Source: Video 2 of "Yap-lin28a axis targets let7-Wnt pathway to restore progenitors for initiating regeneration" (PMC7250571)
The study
The authors damage neuromasts, the small sense organs of the zebrafish lateral line, and study how the remaining cells respond. A neuromast has sensory hair cells in the centre, surrounded by support cells and mantle cells. They compare neomycin alone, which kills mature hair cells, with a more severe injury in which a Notch pathway inhibitor is given before neomycin.

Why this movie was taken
It follows labelled cells live in the neomycin-alone condition. The larva carries atoh1a:TdTomato (red), a reporter for atoh1a, a gene expressed in hair-cell precursors, and brn3c:GFP (green), a membrane-bound GFP used to mark hair cells. In the methods, larvae 5 days after fertilisation get 300 µM neomycin for 30 min, and for filming are anaesthetised and mounted in agarose on a confocal microscope. Single panel with both colours. The printed clock runs from 03:10 to 13:30, apparently hours:minutes, which would make frames about 5 min apart; its zero point is not stated. Scale bar 10 µm.

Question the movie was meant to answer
What happens to the red-labelled cells over the hours after neomycin, and how do their red and green signals change, if at all?

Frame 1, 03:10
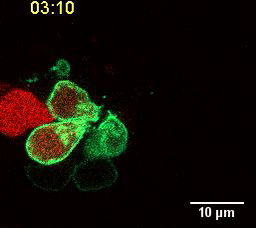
A lateral line neuromast senses water movement through central hair cells, whose apical bundles open ion channels when deflected. Support cells surround them and can supply replacements. In zebrafish, neomycin enters largely through these channels, so mature hair cells die while immature ones are often spared. The experiment asks what the atoh1a-expressing cells then become: whether they survive, divide, or mature into brn3c-positive hair cells.

At this moment the neuromast holds cells at apparently different stages. One large body at the edge of the cluster, a single cell or tightly packed cells, is filled with strong atoh1a:TdTomato and shows no clear brn3c:GFP outline, as expected of precursors not yet committed to visible hair-cell differentiation. Beside it, two pear-shaped cells carry weaker TdTomato inside brn3c:GFP-lined membranes, and their narrow ends converge as hair-cell apices do; they are probably young hair cells that survived or formed recently. GFP inside their necks probably marks protein in secretory membranes. Another cell has GFP but little TdTomato, with a pointed apex, and two neighbours have only faint GFP outlines, either low expression or cells partly out of the optical plane. A small GFP-positive sphere nearby could be a remnant of a killed hair cell, though one frame cannot show this. Because TdTomato is long-lived, its brightness reports past as well as present atoh1a activity.

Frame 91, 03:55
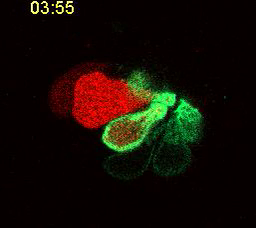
The neuromast shows no clear change of cell state over these 45 minutes: the strongly atoh1a:TdTomato-positive body shows no division and gains no brn3c:GFP outline. As the focal plane shifts, the upper young hair cell's body fades, returns sharply at 03:45 and fades again, so this is not GFP loss or cell death. The TdTomato-rich body also changes outline, with a deep notch beside the upper hair cell at 03:40. Shifting optical level probably explains part of this, but two cells pressed together would look the same, because nothing marks their membranes.

The shifted view does reveal that this body tapers between the two young hair cells toward their shared apices. It is therefore probably precursor tissue already reaching toward the apical surface, where a hair cell would build its bundle. A second, weaker TdTomato cell, also without GFP, lies behind it, so there are at least two candidate precursors.

The two faint cells keep thin outlines even when sharp at 03:45, favouring low brn3c:GFP over poor focus. The small GFP sphere is still present then, so if it is debris, it has not been cleared within 35 minutes.

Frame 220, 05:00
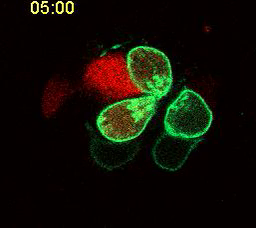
The two faint hair-cell-lineage cells are raising their brn3c:GFP: at their sharpest, both outlines are now about twice as bright as at 03:10, while the older bright cell beside them has hardly changed. This looks like protein accumulating in cells still early in, or recovering, hair-cell expression.

The strongest atoh1a:TdTomato body, by contrast, has built no GFP outline in another 65 minutes and shows no division. Its TdTomato dims at 04:20, 04:30 and 05:00, each time as the focus reaches the hair-cell bodies, and is strong again between them at 04:25, 04:35 and 04:45, so this is not lost expression. If this plane is more basal, the precursor tissue probably sits nearer the apical surface. At 04:20 the part wedged against the hair cells stays brighter than the outer part, which would fit one tilted cell or two cells at different depths. In other neuromast studies, progenitors round up near the surface before dividing, but this body keeps its taper.

The weaker TdTomato cell is now clearly separate and still lacks GFP. The upper young hair cell again shows an intact body, confirming its survival. Networks of GFP fill the neck side of the nucleus in both young hair cells, supporting protein in the ER and Golgi. The third bright GFP cell has little TdTomato, probably because it is older and has lost reporter.

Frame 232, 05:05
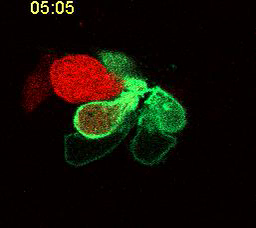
The main precursor body is unchanged, with strong atoh1a:TdTomato and no sign of division. Its large, sharp outline reappears within five minutes as the focus returns to the hair cells' necks, far too fast for new reporter to be made and mature. This supports the view that its smaller profile at 05:00 was only a different optical level, and that it lies nearer the apical surface than its neighbours' bodies. It keeps its taper toward the shared apices, so it has not fully rounded for mitosis, and it still has no brn3c:GFP outline of its own. Whether it is one large cell or two cannot be told without a membrane marker.

The plane also shows that one faint-GFP cell narrows toward the apical centre alongside the lower young hair cell. That shape suggests a hair-cell-lineage cell with low brn3c:GFP, but its lack of visible TdTomato argues against a very recent precursor. The lower hair cell's neck is packed with GFP in lengthwise streaks, probably secretory membranes aligned along microtubules.

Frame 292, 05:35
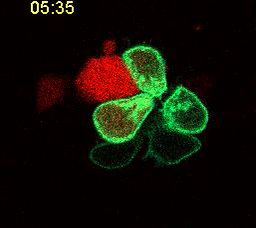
The main precursor body stays in the same state for another 30 minutes: strongly atoh1a:TdTomato-positive, with no visible division and no brn3c:GFP membrane of its own. Its profile shrinks and grows as the upper young hair cell's body comes into and out of view, so this again reflects optical level rather than a change in volume. At 05:15 its outer part is a narrow spur beside a broad part wedged against the hair cells, so it may not be a single cell. At 05:10 and 05:25, TdTomato reaches into the gap beside the hair-cell necks, strengthening the idea of an extension toward the apical surface.

The faint hair-cell-lineage cells continue to brighten slowly in brn3c:GFP, to more than twice their first level. Both young hair cells keep intact bodies, GFP-rich necks and some TdTomato, less than at the start, so neither shows signs of delayed neomycin death.

A small, weaker TdTomato-positive sphere now sits against the precursor's outer side, clear at 05:30 and 05:35. It appears in the planes through the hair-cell bodies, so it could be a cut through a basal process, a bleb or a fragment of another cell. It is too small to be a daughter from division.

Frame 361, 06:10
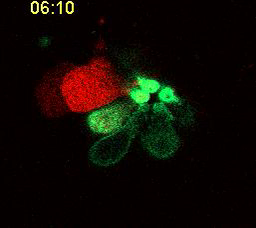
The strongly atoh1a:TdTomato-positive body now looks like two parts: at 06:00 and 06:05 a notch on its outer side divides a lobe beside the upper young hair cell from a broader outer lobe. No rounding or cleavage comes before it, so packed neighbouring cells or a bilobed cell fit better than a division seen here. Neither lobe has a brn3c:GFP outline. At 06:10, nearer the surface, the mass stays broad and sends a faint taper toward the hair-cell apices, which supports an apical attachment.

This more apical view also shows how the hair cells meet the surface. The three bright ones end in compact GFP-rich apices, one ring-like in cross-section, so their vanished bodies do not mean death. Both faint-GFP cells taper into that same cluster, supporting hair-cell identity, and their outlines are now about three times as bright as at the start. The weaker precursor, also without GFP, appears broader and right behind the main mass.

The small TdTomato sphere grows brighter, touches the lobe beside the upper hair cell at 06:00 and persists as a dim spot at 06:10, so it is probably a basal swelling or a bleb. A little TdTomato also appears on the upper hair cell's far flank by 06:05.

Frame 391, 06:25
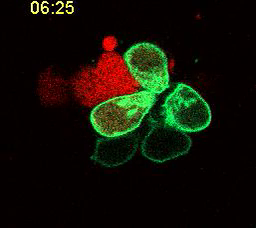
The main precursor mass keeps its two lobes and still has no brn3c:GFP outline of its own. Between 06:15 and 06:25, as the plane returns from apices to hair-cell bodies, its outer lobe dims while the lobe wedged between the two young hair cells stays strong. The wedged lobe therefore reaches deeper than the outer one, as two neighbouring cells at different depths would, or one cell leaning outward near the surface. No membrane marker yet separates these readings, and no cell rounds up.

The small sphere is now as rich in TdTomato as the precursor and touches the inner lobe at 06:15. Shared brightness and contact suggest the sphere belongs to the precursor, as a basal swelling or a bleb.

A TdTomato patch also lies across the upper hair cell's neck at 06:15 and on its far flank by 06:25, perhaps a thin precursor process or another weakly expressing cell. The hair cells keep their shapes.

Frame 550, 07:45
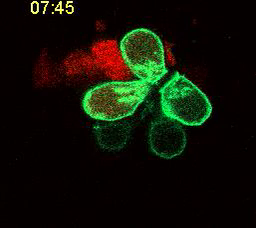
The main precursor mass is now best read as two cells, both still strongly atoh1a:TdTomato-positive and without clear brn3c:GFP outlines after another 80 minutes. A notch persists between its equally bright lobes from 06:50, and at 07:00 a thin line of lower TdTomato runs inward from it, as a boundary between two cell bodies would. Deeper among the hair-cell bodies at 07:45 the inner lobe stays strong while the outer fades to a dim patch, so the two bodies reach different depths. No rounding or cleavage accompanies the notch, and the widest section of the mass is no larger than at 04:10, so I see no division.

At 07:15, near the surface, TdTomato tapers to the hair-cell apices and overlaps GFP there, supporting an apical attachment. One faint-GFP cell shows a long, GFP-filled neck. With outlines of both faint cells now about three to four times as bright as at 03:10, they are probably hair cells building up membrane GFP. The lower young hair cell meanwhile has lost about a third of its TdTomato.

The TdTomato sphere separates by 06:35, then dims, and remains dim at 07:45 although the hair-cell bodies are sharp again. A shed bleb drifting away or breaking down is possible, but so is a moving process. The TdTomato patch on the upper hair cell's far flank persists.

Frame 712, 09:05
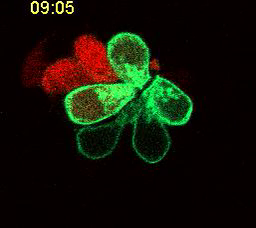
The two strongly atoh1a:TdTomato-positive precursors are starting to make brn3c:GFP. From 07:50 a very faint GFP line runs inward from the notch between them, returning at the same place and angle in nearly every sharp view and clear by 08:45. It shows that they are two separate cells. GFP probably shows here first because two membranes lie back to back, doubling a weak signal; by 08:40 to 08:50 their outer edges also seem to rise slightly above background, though this is at the limit of detection.

Between 07:55 and 08:50, near the surface, the pair sends a weaker taper that meets GFP at the hair-cell apices, which again supports apical attachment of at least one. By 09:05, back among the hair-cell bodies, a cleft and dimmer seam separate two elongated bodies, one against each young hair cell.

Neither cell rounds up, so I see no division here; a pair born before filming is plausible, since support-cell progenitors usually divide into two hair cells (PMC6433462).

The outer body dims at 07:45 and again at 09:00 and recovers within five to ten minutes, so this reflects focal level. The small TdTomato sphere stays dim and is no longer visible at 09:05, consistent with clearance or a change of plane. The older hair cells remain intact, and the two faint ones keep brightening.

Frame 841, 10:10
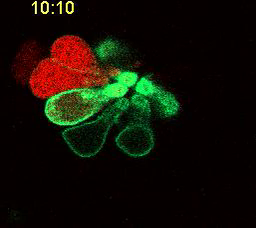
The two strongly atoh1a:TdTomato-positive cells are becoming hair cells: their shared brn3c:GFP seam strengthens through 10:10, and a weak but nearly continuous GFP rim now follows the outer, unshared edges of both, visible in sharp planes from 09:35. Signal on unshared edges shows that each cell makes GFP itself. By 10:10 the rim is between two and three times its level before 07:30, yet still only a small fraction of that of the young hair cells, so the membrane protein has only begun to accumulate.

From 09:35, GFP and TdTomato also overlap at the tip of their taper beside the hair-cell apices. This could be new GFP at their own apical ends, or overlap with a neighbour's neck. TdTomato stays strong in matching planes, as expected if a long-lived reporter persists while the later hair-cell programme begins.

Neither cell divides, so this looks like differentiation of an existing pair. The weaker precursor remains GFP-negative. The upper young hair cell reappears intact at 10:00, a plane so deep that the outer precursor shows only as a dim, granular base.

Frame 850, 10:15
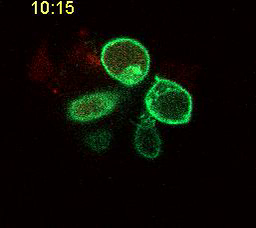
The two strong precursors have almost certainly not lost atoh1a:TdTomato. Their bodies nearly vanish within five minutes because the plane has dropped below them, to the basal parts of the hair cells. The lower young hair cell, full-bodied with a neck at 10:10, is now only a blurred, neckless graze, and its faint-GFP neighbour is a dim patch. A long-lived reporter could not fade this fast, and no broken cell bodies suggest death, although one frame alone cannot exclude it.

This level supports precursor bodies that sit nearer the surface than most of the hair-cell bodies. Dim TdTomato beside the upper hair cell and a few small puncta are probably basal processes or debris. The faint GFP line between the pair cannot be judged here, so its differentiation is neither strengthened nor weakened.

The upper young hair cell is healthy: it has a complete brn3c:GFP outline, residual TdTomato, and a GFP-rich cap, probably secretory membranes, facing the apical centre.

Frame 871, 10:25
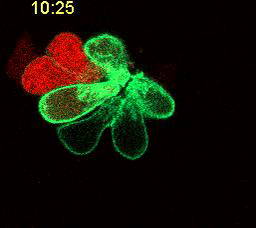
The paired precursors survived and are continuing toward hair-cell identity. Both regain full atoh1a:TdTomato within ten minutes as the plane rises from the hair-cell bases to their necks, confirming that their disappearance at 10:15 was optical. The one beside the upper hair cell returns first, at 10:20, so it probably reaches deeper than its partner.

The brn3c:GFP seam between them is visible again at 10:25, as strong as before the shift, and runs toward the apices, where GFP mixes with TdTomato in their taper. A thin GFP rim again follows the outer edges of both cells, and mixed signal lies over the lower cell's base at 10:20, where its membrane would be cut face-on. Both cells are therefore placing brn3c:GFP in their membranes, though still far less than the mature-looking outlines beside them.

Neither cell divides. The weaker precursor behind them remains GFP-negative, and both faint-GFP cells again show intact pear shapes with necks reaching the apical centre.

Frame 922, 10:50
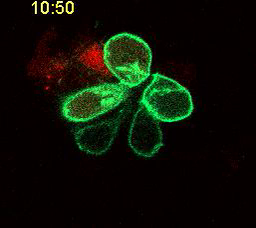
The paired precursors are now more clearly committed to hair-cell fate: both remain rich in atoh1a:TdTomato and undivided while their brn3c:GFP grows. Through 10:45, as the plane rises to the surface, the GFP seam between them strengthens and continues along their taper, and a thin rim traces the outer edges of both cells, by 10:30 about three times its level before 07:30. Expression at unshared edges shows that both make the protein, though still weakly.

The surface view shows five compact GFP-rich apices, matching three bright and two faint-GFP hair cells. The faint cells' apices are small but bright, so they probably concentrate membrane protein there. Beside these, the pair's taper ends in mixed GFP and TdTomato that at 10:40 and 10:45 forms two small spots, probably one apex per cell. With the neighbouring necks mostly out of plane, this favours new GFP at the precursors' apical ends over overlap.

At 10:50 the plane drops to the hair-cell bases and the precursor bodies vanish, as at 10:15. Only a TdTomato wedge beside the upper hair cell stays strong, supporting a deeper reach for that precursor. The weaker precursor showed no GFP outline through 10:45.

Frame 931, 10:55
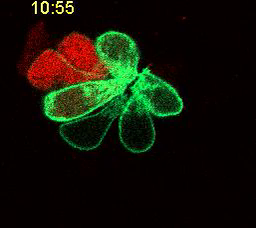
The paired precursors are intact and are building early hair-cell membrane. Their strong atoh1a:TdTomato bodies return within five minutes as the plane rises from the hair-cell bases to the necks, so their loss at 10:50 was again optical. The brn3c:GFP seam between them is now nearly continuous, from the outer cleft down into their shared taper.

In the taper, TdTomato weakens and GFP is spread as a haze rather than confined to a line. The young hair cells likewise have GFP-rich necks, so the haze probably marks new protein in secretory membranes on the apical side of the nuclei, though blur from the bright neighbouring neck could contribute. The outer edges of both cells carry a faint GFP rim, weaker than the seam because only one membrane contributes there.

Neither precursor is dividing. The weaker one behind them remains GFP-negative, and the five older GFP-positive cells keep their pear shapes and converging necks. The two faint ones are no longer so faint: their outlines are several times brighter than at 03:10.

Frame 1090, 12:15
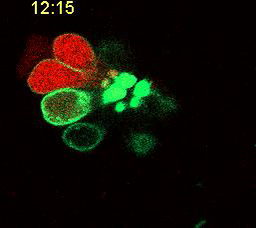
Both precursors are now differentiating into hair cells, each with its own clear brn3c:GFP membrane. The rim along their outer, unshared edges strengthens through the interval, from about three times its level before 07:30 at 11:00 to five times by 12:10, and by 12:15 it surrounds most of both bodies. The rims remain far weaker than those of the two TdTomato-containing young hair cells, so brn3c:GFP is probably still accumulating.

In the surface view at 12:15, the pair's tapers end in two well-separated spots of mixed TdTomato and GFP, one apex per cell, beside five GFP-rich apices. Their stronger GFP suggests membrane protein gathers apically, where hair bundles would form, though no bundle is resolved.

atoh1a:TdTomato stays strong, so the cells carry both reporters, and neither has divided. The lower young hair cell, by contrast, has lost about half of its TdTomato since 03:10 while its own GFP stayed bright, as expected if atoh1a transcription ends early in hair-cell maturation and old reporter decays; some bleaching may add to this. The weaker precursor still lacks GFP, suggesting it lags behind or has taken no such step.

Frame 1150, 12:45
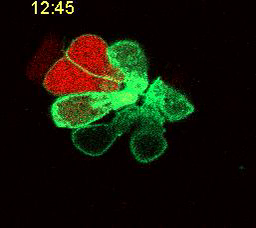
The paired cells keep differentiating, and each now has the layout of a young hair cell: a body filled with atoh1a:TdTomato, a thin brn3c:GFP rim, and its own neck and apex. Their two apical spots persist in every surface view from 12:15 to 12:40, so they are real structures. The spots become smaller and richer in GFP than TdTomato by 12:40, but the bodies shrink too as the plane nears the surface. This probably shows membrane GFP gathered at the very tip, with little cytoplasm there, rather than TdTomato loss.

Back among the necks at 12:45, a continuous GFP seam separates the tapers, and each taper holds its own GFP haze. This favours secretory membranes inside each cell over the neighbour's blur I considered at 10:55. Their rims remain much weaker than those of the young hair cells.

Dark gaps between converging necks are probably unlabelled support-cell processes. All five older GFP-positive cells remain intact, no cell divides, and the weaker precursor still lacks a GFP outline.

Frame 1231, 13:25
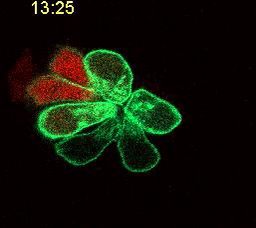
The paired cells continue as young hair cells without a new change of state: both keep strong atoh1a:TdTomato, a thin brn3c:GFP rim and a shared seam through 13:15. In each neck, the GFP haze ends fairly abruptly where the TdTomato-filled body begins, as it does in the lower young hair cell. This fits secretory membranes packed on the apical side of a large nucleus, and the haze lies on both sides of the seam, so each cell probably has its own.

By 13:25 the plane has dropped to the bodies of the older hair cells, so the pair's smaller, dimmer profiles are not reporter loss. Their outer edges become a soft fringe of mixed signal, as expected where GFP-bearing membrane curves toward the base and is cut obliquely; GFP therefore probably covers the lower membrane too.

The weaker precursor persists at this deeper level, angular and still without GFP. All five older GFP-positive cells remain intact, and no cell divides.

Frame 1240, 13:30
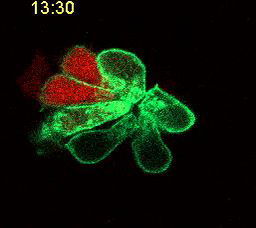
The paired cells end the movie as young hair cells, still rich in atoh1a:TdTomato and now edged almost all round by a thin brn3c:GFP membrane. As the plane rises slightly, their rims sharpen again, and GFP haze in each tapering neck still stops where the body begins. Over the recording their rim GFP rose about sixfold from background, while TdTomato fell at most slightly, by about a tenth in the last hour, and neither was seen to divide; this fits direct differentiation of existing precursors. The weaker precursor has not visibly followed. The two once-faint cells keep clear GFP outlines.

The unexpected change is in the lower young hair cell. Its smooth, closed base of five minutes ago is replaced by granular GFP that spills outward beyond the former edge, while its neck stays packed with GFP and its body keeps about half its original TdTomato. Neighbouring outlines stay sharp, so general blur is unlikely. The base may be blebbing or breaking down, possibly in late neomycin or imaging damage, but an oblique cut through a tilted base is also possible. A single last frame cannot establish death.

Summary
A neuromast senses water movement through central hair cells. After neomycin kills mature ones, surviving immature cells and new cells from atoh1a-expressing precursors can restore it. At 03:10, three bright and two faint brn3c:GFP-positive cells were present, two of the bright ones with residual atoh1a:TdTomato, probably young survivors. Beside them lay a TdTomato-rich mass without GFP. It looked like one body at first, was two-lobed by 06:00, and proved to be two cells when a GFP seam appeared between the lobes (first traceable about 07:50, clear by 08:45).

The pair's GFP then rose steadily: a weak rim followed the outer edges of both from about 09:35, the seam was nearly continuous by 10:55, and rims surrounded most of both bodies by 12:15, with one apical spot per cell. By 13:30 both resembled young hair cells, still rich in TdTomato. I saw no division, and a weaker precursor stayed GFP-negative. Meanwhile the two faint cells brightened several-fold in GFP, and the lower young hair cell lost about half its TdTomato. Repeated disappearances of cell bodies followed focal shifts. All five older cells persisted, although one had a disrupted-looking base in the last frame.

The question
The two strongly TdTomato-positive cells survived, were not seen to divide, and gained brn3c:GFP while keeping TdTomato, so they probably differentiated directly into hair cells. No GFP outline was detectable up to 07:30; a seam was traceable from 07:50, rims on both cells from about 09:35, and by 13:15 the rim signal was about six times its early background level. Their TdTomato held nearly constant until about 12:45 and then fell by about a tenth. A third, weaker cell stayed GFP-negative.

The movie answers clearly for this pair, but partly overall. It shows one neuromast in shifting single planes, and the clock's zero is unstated. Before the lobes appeared, no membrane marker separated the pair, so an unseen early division is unlikely rather than excluded: no rounding was seen, and the widest section of the mass stayed near 90 µm² from 04:10 to 09:15. It cannot show whether the pair arose after neomycin or earlier, or whether the cells became functional.

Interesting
1. The pair gained GFP almost together while the weaker precursor lagged. They may be sisters from one division before filming; the shared timing is fairly certain, their kinship a guess. Earlier filming with a nuclear marker, or clonal labelling, would test it.

2. The two faint-GFP cells, with no obvious TdTomato, increased their outline signal about three- to fivefold, mostly before 09:00, while the older bright cell beside them rose only by about a fifth. Focus or display gain alone would not do this, so the rise is fairly certain. They could be young hair cells in which the TdTomato transgene is silent, or survivors recovering expression. Filming from before neomycin with a bundle marker would separate these.

3. TdTomato fell by half in the lower young hair cell but barely in the pair or the weaker precursor. This suggests that the cell had stopped making reporter while the pair still made it or had made it recently; bleaching alone should have dimmed all of them. A short-lived atoh1a reporter would test it.

4. The lower young hair cell's base became granular and spilled GFP at 13:30. This could be delayed death of a survivor, light damage or an oblique cut. The change is clear; its cause is very uncertain. Longer z-stack filming with a death reporter, plus untreated imaged controls, would decide.

